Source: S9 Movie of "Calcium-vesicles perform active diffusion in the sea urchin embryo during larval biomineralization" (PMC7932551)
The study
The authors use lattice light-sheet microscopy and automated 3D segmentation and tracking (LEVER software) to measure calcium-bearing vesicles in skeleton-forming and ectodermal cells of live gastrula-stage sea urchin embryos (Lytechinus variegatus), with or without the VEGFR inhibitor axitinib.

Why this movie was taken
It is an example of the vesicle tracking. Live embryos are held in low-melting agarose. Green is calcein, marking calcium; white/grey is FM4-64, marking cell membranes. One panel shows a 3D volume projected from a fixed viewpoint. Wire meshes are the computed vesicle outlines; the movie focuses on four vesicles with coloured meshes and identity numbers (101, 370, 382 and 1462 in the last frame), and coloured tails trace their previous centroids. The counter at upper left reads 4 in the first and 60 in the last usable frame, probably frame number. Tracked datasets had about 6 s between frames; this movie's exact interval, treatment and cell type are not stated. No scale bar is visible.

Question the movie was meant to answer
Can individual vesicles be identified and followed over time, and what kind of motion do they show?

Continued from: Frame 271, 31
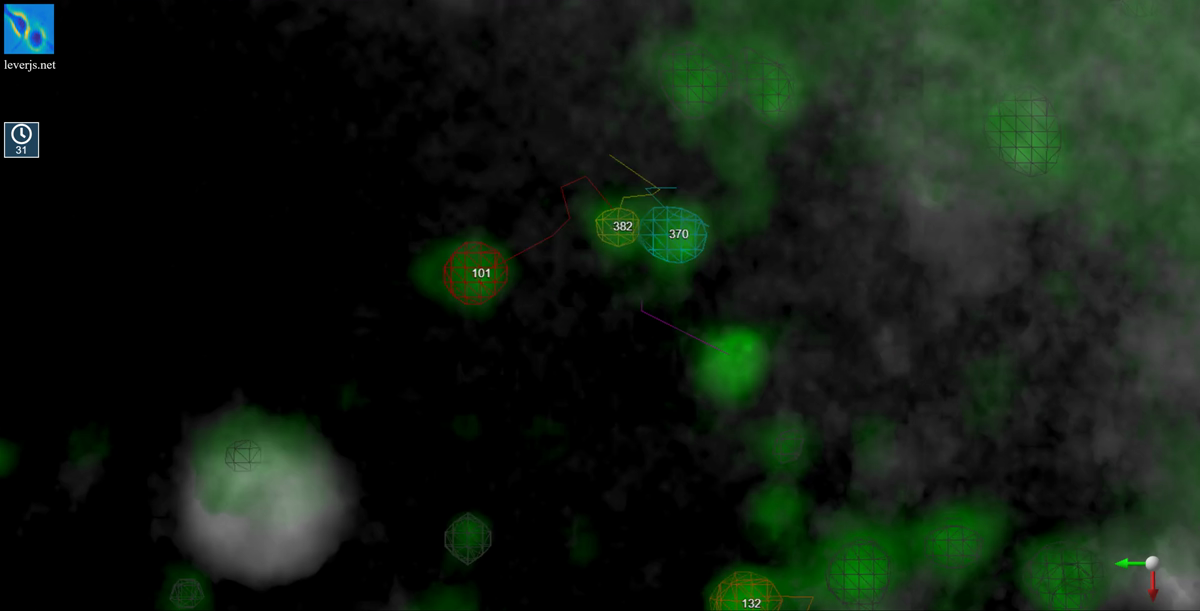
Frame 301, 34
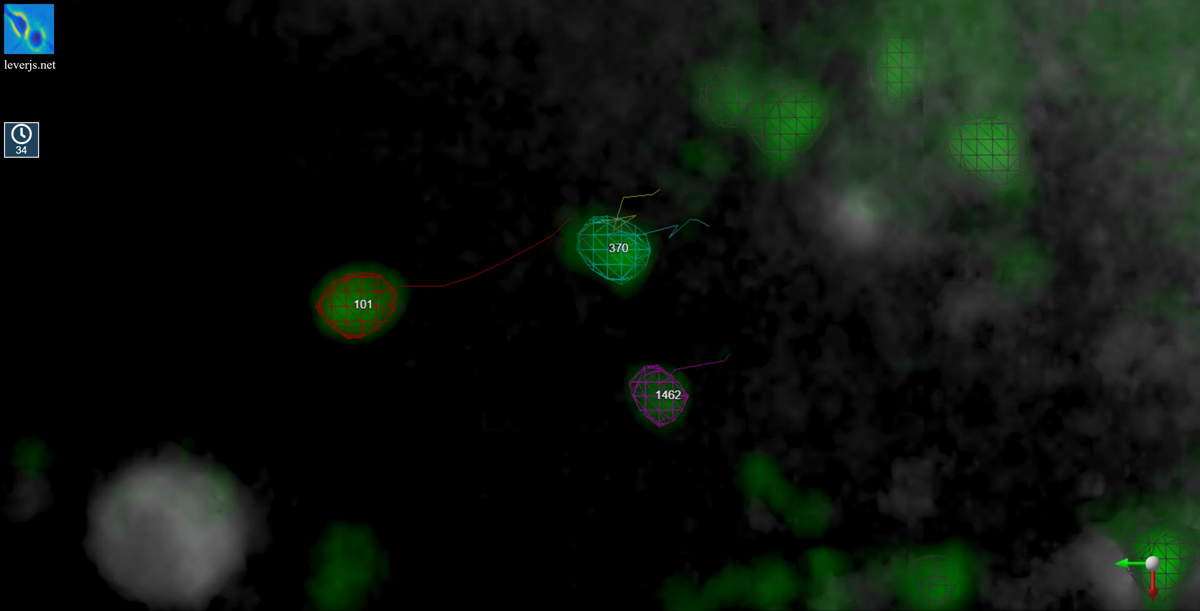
The vesicles are mostly being carried by movement of the cell or embryo, and that movement is uneven from place to place. From clock 32 to 33, vesicles 101, 370, 382, 1462 and the large FM4-64-rich body all shift the same way by similar amounts, though 132 does not join in. Either side of that step, 370 and 1462 stay nearly a fixed distance apart while 101 goes further, and in the last step the large body also moves well ahead of them. Rotation or shear fits this at least as well as a motor on 101.

Vesicle 382 closes on 370, then loses its number at clock 34, with calcein left on that side of 370. Earlier losses were reversible, so hiding in projection is likelier than fusion, which remains untested. Vesicle 1462 keeps its number.

The large body's calcein narrows to a peak, then almost vanishes while FM4-64 persists. Turning or a change in depth probably explains this better than calcium release. Its jagged inner edge briefly returned, so that edge says little about a hollow interior.

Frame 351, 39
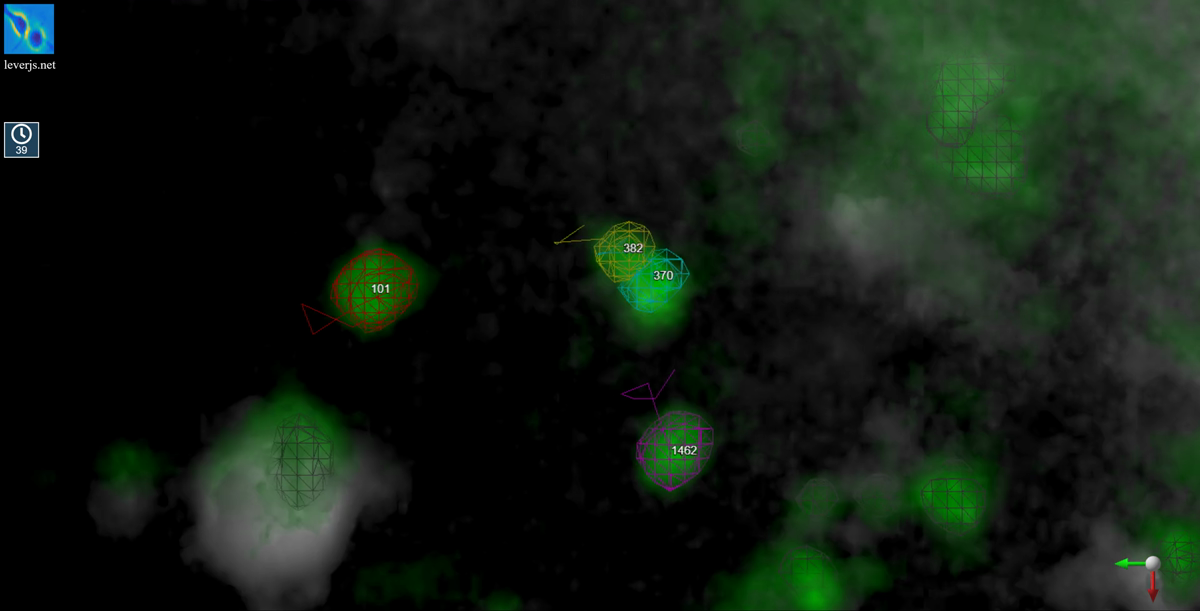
The cell or embryo rocks back again, and 101's lead goes with it. Until clock 36, 101 and 1462 drift onward while 370 stalls; by clock 37 all four followed vesicles and the large FM4-64-rich body have reversed. The body moves about twice as far as most of the vesicles, so shear or rotation still fits. Vesicle 101 ends roughly as far from 370 as it began, which favours an excursion over delivery.

Vesicle 1462 then stands out. After clock 37 it takes two lengthening steps away from 370, although 370 and 382 follow the same way more slowly, while 101 and the large body shift the opposite way. Because the pair joins in, local flow shared by this group, or tilt, fits at least as well as a brief motor pull on 1462; two steps cannot decide.

Vesicle 382 regains its number beside 370 and stays close through the reversal, separately outlined; fusion is not supported, but shared flow or a loose tether is possible. Calcein also returns to the large body, supporting turning or depth change rather than calcium release.

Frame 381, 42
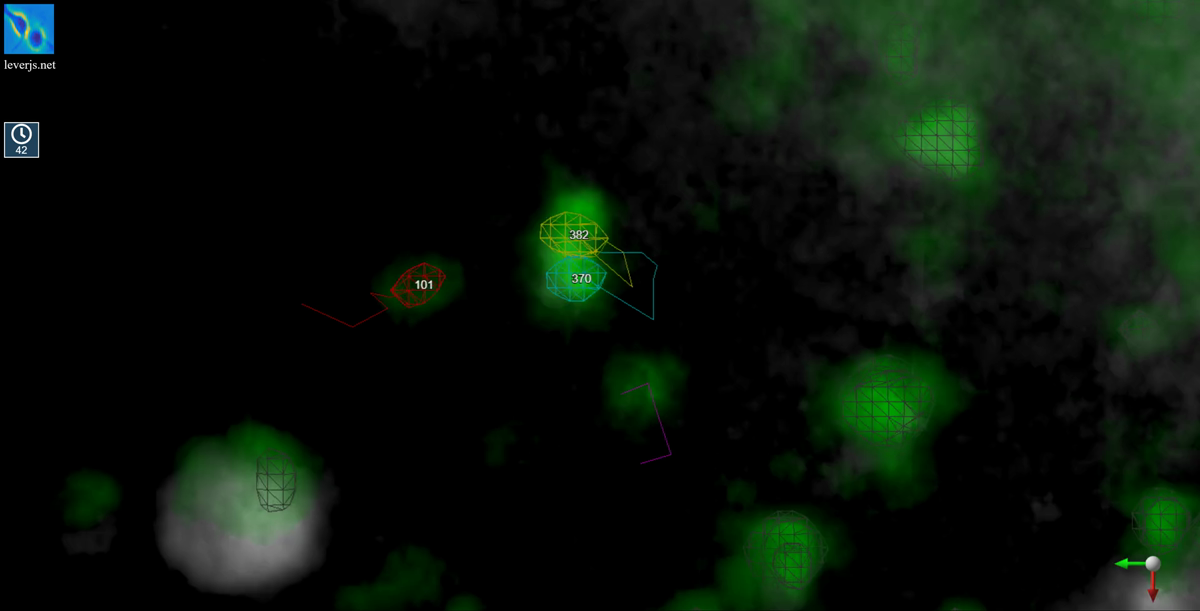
Vesicle 101 and the 370–382 pair now converge from opposite sides, which a rigid shift of the cell cannot produce. Vesicles 370 and 382 first dip together toward 1462, then at clock 41 jump back and toward 101, and barely move afterward. The large FM4-64-rich body and the vesicle beyond 1462 share that sideways direction, so the pair probably rode a wider movement. Vesicle 101 goes against it in small steps, but it is unnumbered at clock 41, when haze is strong, and only its calcein bridges that gap; local flow, a different depth or a motor pull remain possible.

My hint of a motor-driven run in 1462 is weaker: its next step is short and sideways, then its number disappears and its calcein drifts back toward 370, not sideways with the pair.

Vesicle 101's calcein dims and stays dim at clock 42 while 370, 382 and others brighten as the haze clears, so haze cannot explain it. Movement in depth is likelier than release, given its earlier recovery. Calcein merges around 370 and 382, but both keep separate meshes, so fusion is not shown. A bright calcein lobe also appears on the far side of 382, outside its outline; a third vesicle or a misplaced outline could explain it.

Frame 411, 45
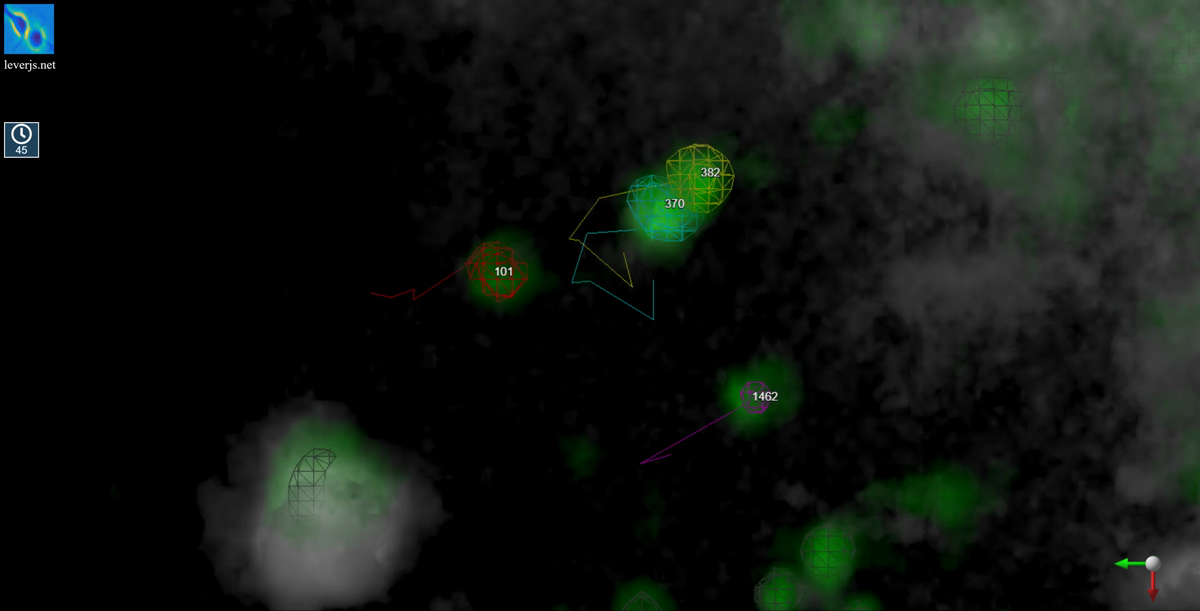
The convergence of 101 with the 370–382 pair ends as another broad movement of the cell or embryo carries them along together. From clock 42 to 43 the pair moves sideways relative to this drift while 101 barely shifts; then 101, 370 and the large FM4-64-rich body all move back the same way, 101 and 370 by similar amounts, with smaller steps for those two by clock 45. Vesicle 101 therefore stays about as far from 370 as before, weakening any case that a motor was drawing them together.

Vesicle 382 loses its number at clock 44, then returns touching 370 in projection. Its number comes back on the bright calcein lobe that had lain outside its outline, so its large step may be partly a change of outline or even of vesicle. The apparent swing of the pair could mean a loose tether or turning within a shared flow, but it carries that doubt. Fusion is still unsupported.

Vesicle 101's calcein recovers by clocks 43–44, strengthening depth over release. Calcein at 1462's place swerves away from the pair and then partly back before its number returns, so the straight tail hides a detour and continuity across the gap is inferred.

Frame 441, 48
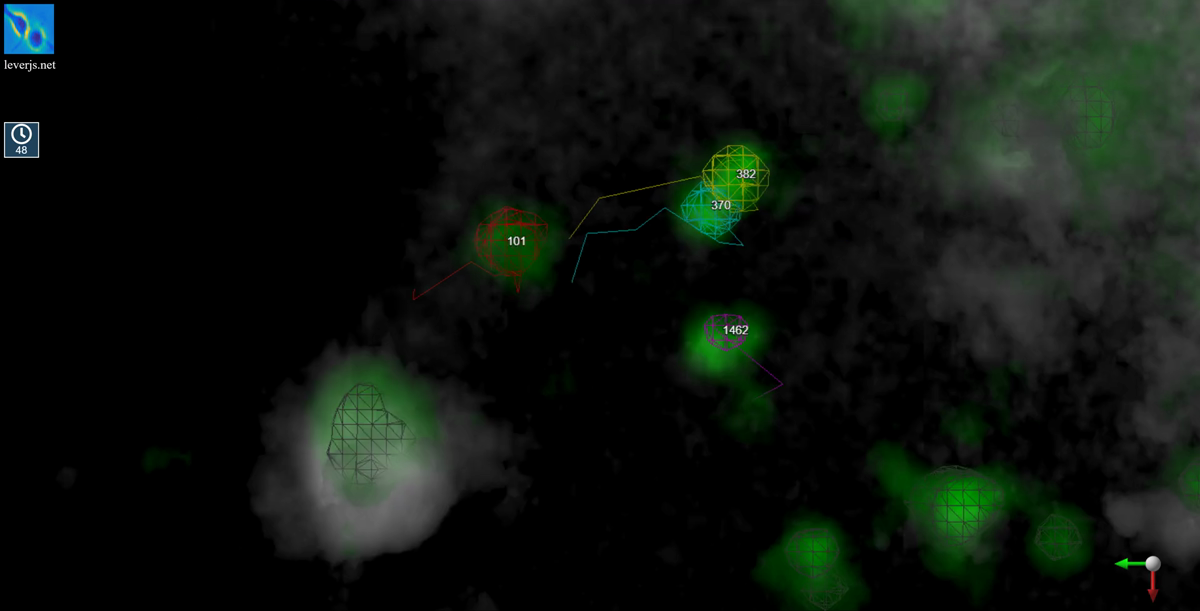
The cell or embryo probably rocks once more and carries the vesicles with it. To clock 46, all four followed vesicles' calcein and the large FM4-64-rich body share a sideways component. Their motion loses coherence to clock 47, then all turn back in the last step, as do other calcein-positive vesicles by smaller amounts. These unequal returns again fit shear or rotation better than rigid sliding.

Vesicle 101 lags the 370–382 pair at first, so their gap widens and then only partly closes, with no approach to a shared target. Vesicles 370 and 382 stay together while swinging around each other, which keeps a loose tether possible.

Vesicle 1462 loses its number and regains it. Its calcein stretches, then resolves into a bright vesicle that makes the largest return and a dim spot left behind. A second vesicle emerging from overlap is likelier than budding, which is unproven.

Calcein in the large body forms a clearer oval partly bordered by FM4-64, consistent with membrane around a calcein-bearing core, though turning could expose it similarly.

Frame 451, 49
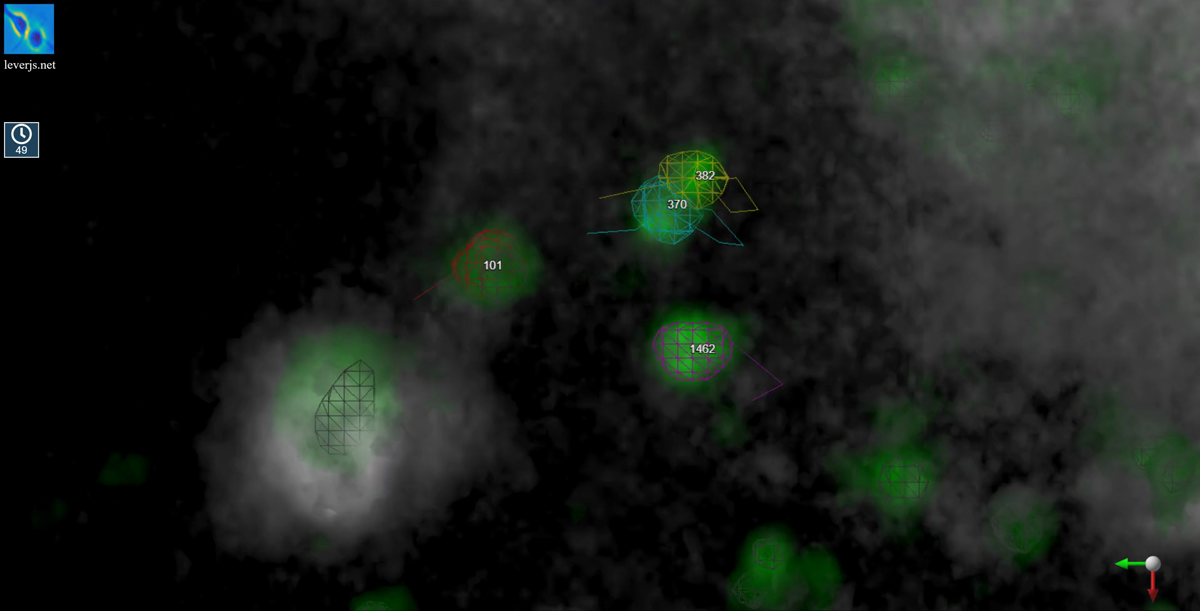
The cell or embryo keeps moving in the direction it turned at clock 48, carrying the vesicles with it. All four followed vesicles, the large FM4-64-rich body and several outlying calcein-positive vesicles share a sideways component. Across that direction they diverge: 101 and 1462 shift one way, the large body and some outlying vesicles the other, and 370 and 382 hardly at all. A single in-plane rotation does not easily explain this, so different depths, separate cells or local flow probably contribute.

Vesicles 370 and 382 travel as a unit without swinging. This is consistent with a loose tether, but one step of shared flow would look the same. Vesicle 101 closes only slightly on them.

Vesicle 1462's mesh expands to fill its already bright calcein signal, so its apparent enlargement is mostly outlining. The dim spot nearby moves with it but fades, probably into depth, adding no support for budding.

FM4-64 still borders the large body's calcein, supporting a membrane-bounded core.

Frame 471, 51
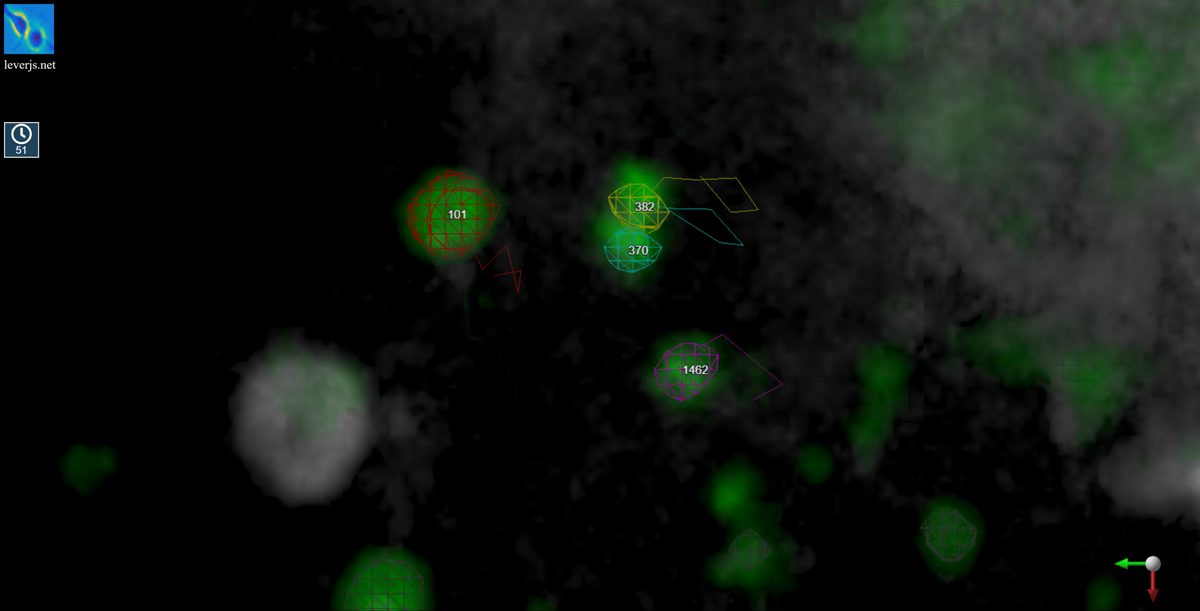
The cell or embryo's sideways drift continues, probably now with a tilt that carries material to different depths. Vesicles 101, 370, 382, 1462's calcein and the large FM4-64-rich body all shift the same way to clock 50. Then 101 takes a longer diagonal step, while the pair keeps its sideways component and 1462 turns away. Vesicle 101's calcein brightens and fills a larger mesh as 1462's dims, so depth change fits better than calcium gain in one and loss in the other.

Vesicles 370 and 382 seem to move opposite to 101 across the drift, but their calcein shifts less than their meshes. A bright spot is left outside 382's mesh, so this countermotion is partly outlining; a third vesicle is possible. The pair stays together without shown fusion.

Vesicle 1462's number lapses, then returns.

The large body becomes compact, FM4-64 covers its face and little calcein remains visible. That weakens my membrane-bounded-core reading; turning or depth could explain both views.

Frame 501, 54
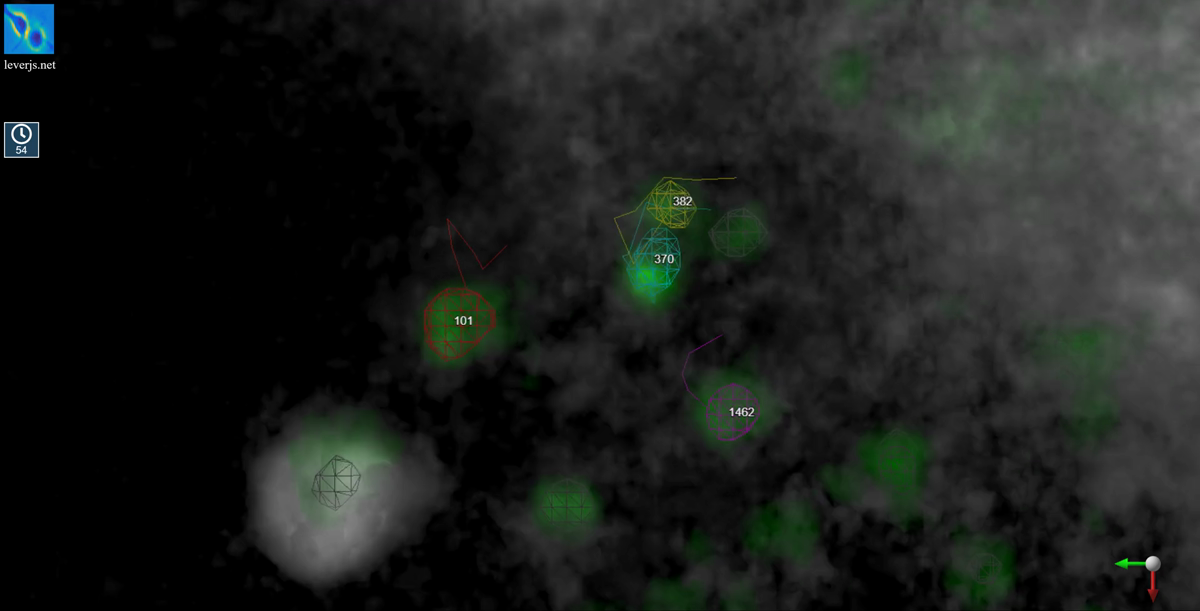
The cell or embryo turns back and carries the vesicles with it. Vesicle 101 starts across the earlier drift while the pair hardly moves; by clock 53 all four vesicles and the large FM4-64-rich body shift together, partly reversing that drift. Coherence then breaks down: 101 continues a little, 1462 nearly stops, and the 370 and 382 outlines jump back.

Much of that jump may be mistaken outlining. The brightest calcein beside 370 moves less than its mesh, which stretches, while 382's mesh lands on dim calcein as the bright signal above the pair disappears. Vesicle 382's identity is therefore uncertain, and neither fusion nor calcium release is shown.

Vesicle 101 dims while 1462 brightens to clock 53 before fading, roughly reversing their earlier exchange and supporting tilt or depth change. A faint calcein neighbour beside 101 merges with it or leaves view.

The large body's calcein returns as a broad cap that is now outlined, so its near-absence at clock 51 was temporary, again favouring turning. This keeps a distinct calcein-bearing region plausible, but not a membrane-enclosed core.

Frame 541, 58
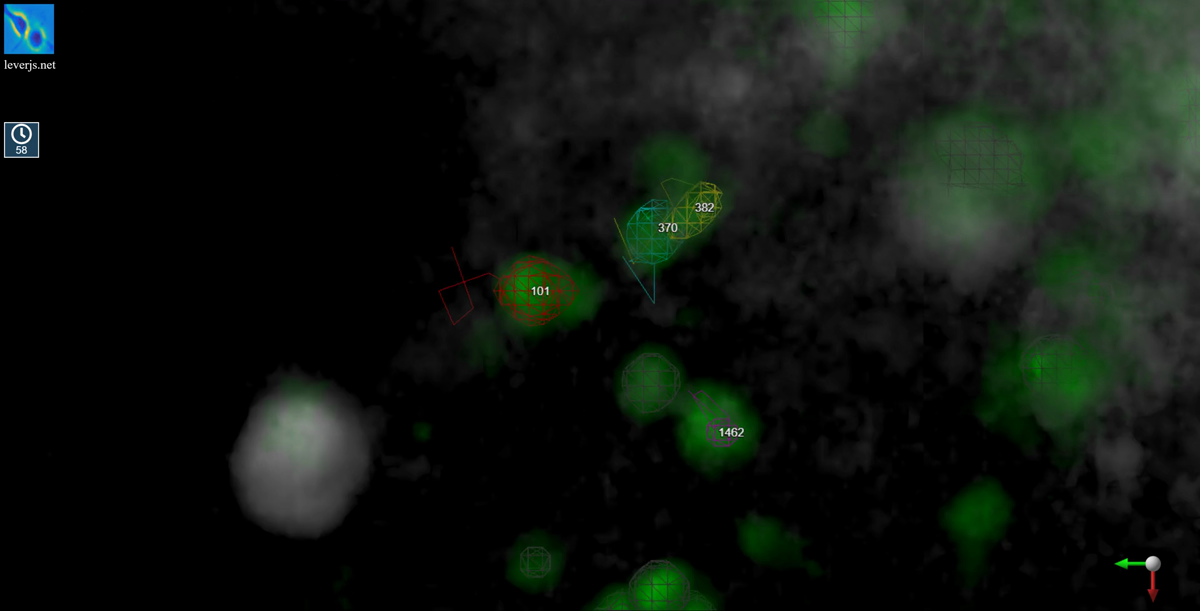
The 101 vesicle moves toward the 370 vesicle in a way that drift of the cell or embryo cannot fully explain. To clock 55, vesicles 370 and 1462 and the large FM4-64-rich body share a sideways shift. By clock 58, 101 has closed about a third of its gap to 370, while the large body ends displaced the other way. A motor pull, local flow or different depth is possible. The case is weakened because 101 vanishes at clock 55, leaving only faint calcein, and its outline then shifts within a two-lobed signal; only the last step clearly moves the calcein itself. Vesicle 370 is itself unnumbered at clock 57, although its calcein stays in place.

Vesicle 1462's calcein widens, then resolves into two rounded bodies that move apart. Its number drops out at clock 57, just as they resolve, and returns on the brighter one. Because that body stays bright, a neighbour emerging from overlap is likelier than fission, but which of the two was 1462 is inferred.

Vesicle 382's outline abandons calcein that persists above 370 and settles on 370's edge, so its identity is now doubtful and fusion remains unsupported.

The large body's calcein cap swells and fades again, consistent with turning.

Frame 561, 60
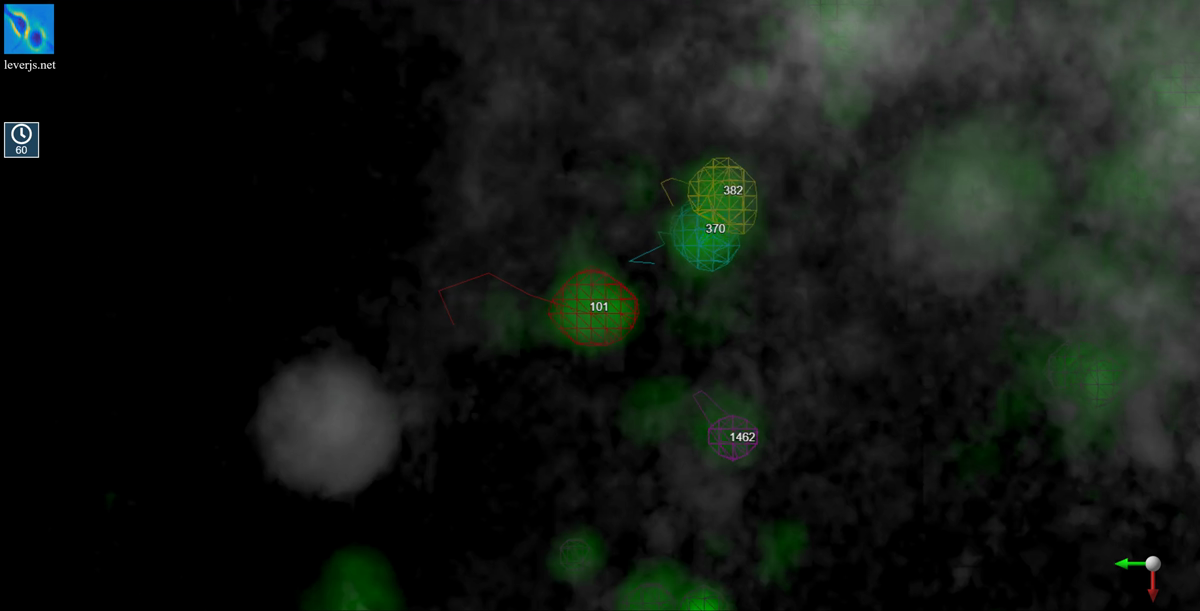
The cell or embryo probably carries the vesicles sideways again, but unevenly. To clock 59, 101 moves furthest, 370 follows by a smaller step and 1462 hardly shifts; then 101 slips back while 370 continues a little. Their gap is again about as wide as at clock 58, so 101's latest gain was temporary and my motor-pull suggestion is weaker. The large FM4-64-rich body joins the sideways shift, then moves mainly across it, consistent with shear or rotation.

Vesicle 382's mesh expands at clock 60 around a rounded calcein lobe distinct from 370. That supports two adjacent vesicles rather than fusion, though calcein above the pair fades and 382's identity stays doubtful.

Vesicle 1462 and its neighbour dim as haze rises, while 101 stays bright; depth change plus haze is likelier than calcium release. The large body's calcein cap disappears again.

Overall, vesicles are followed with interruptions, showing shared drift and brief excursions but no sustained delivery.

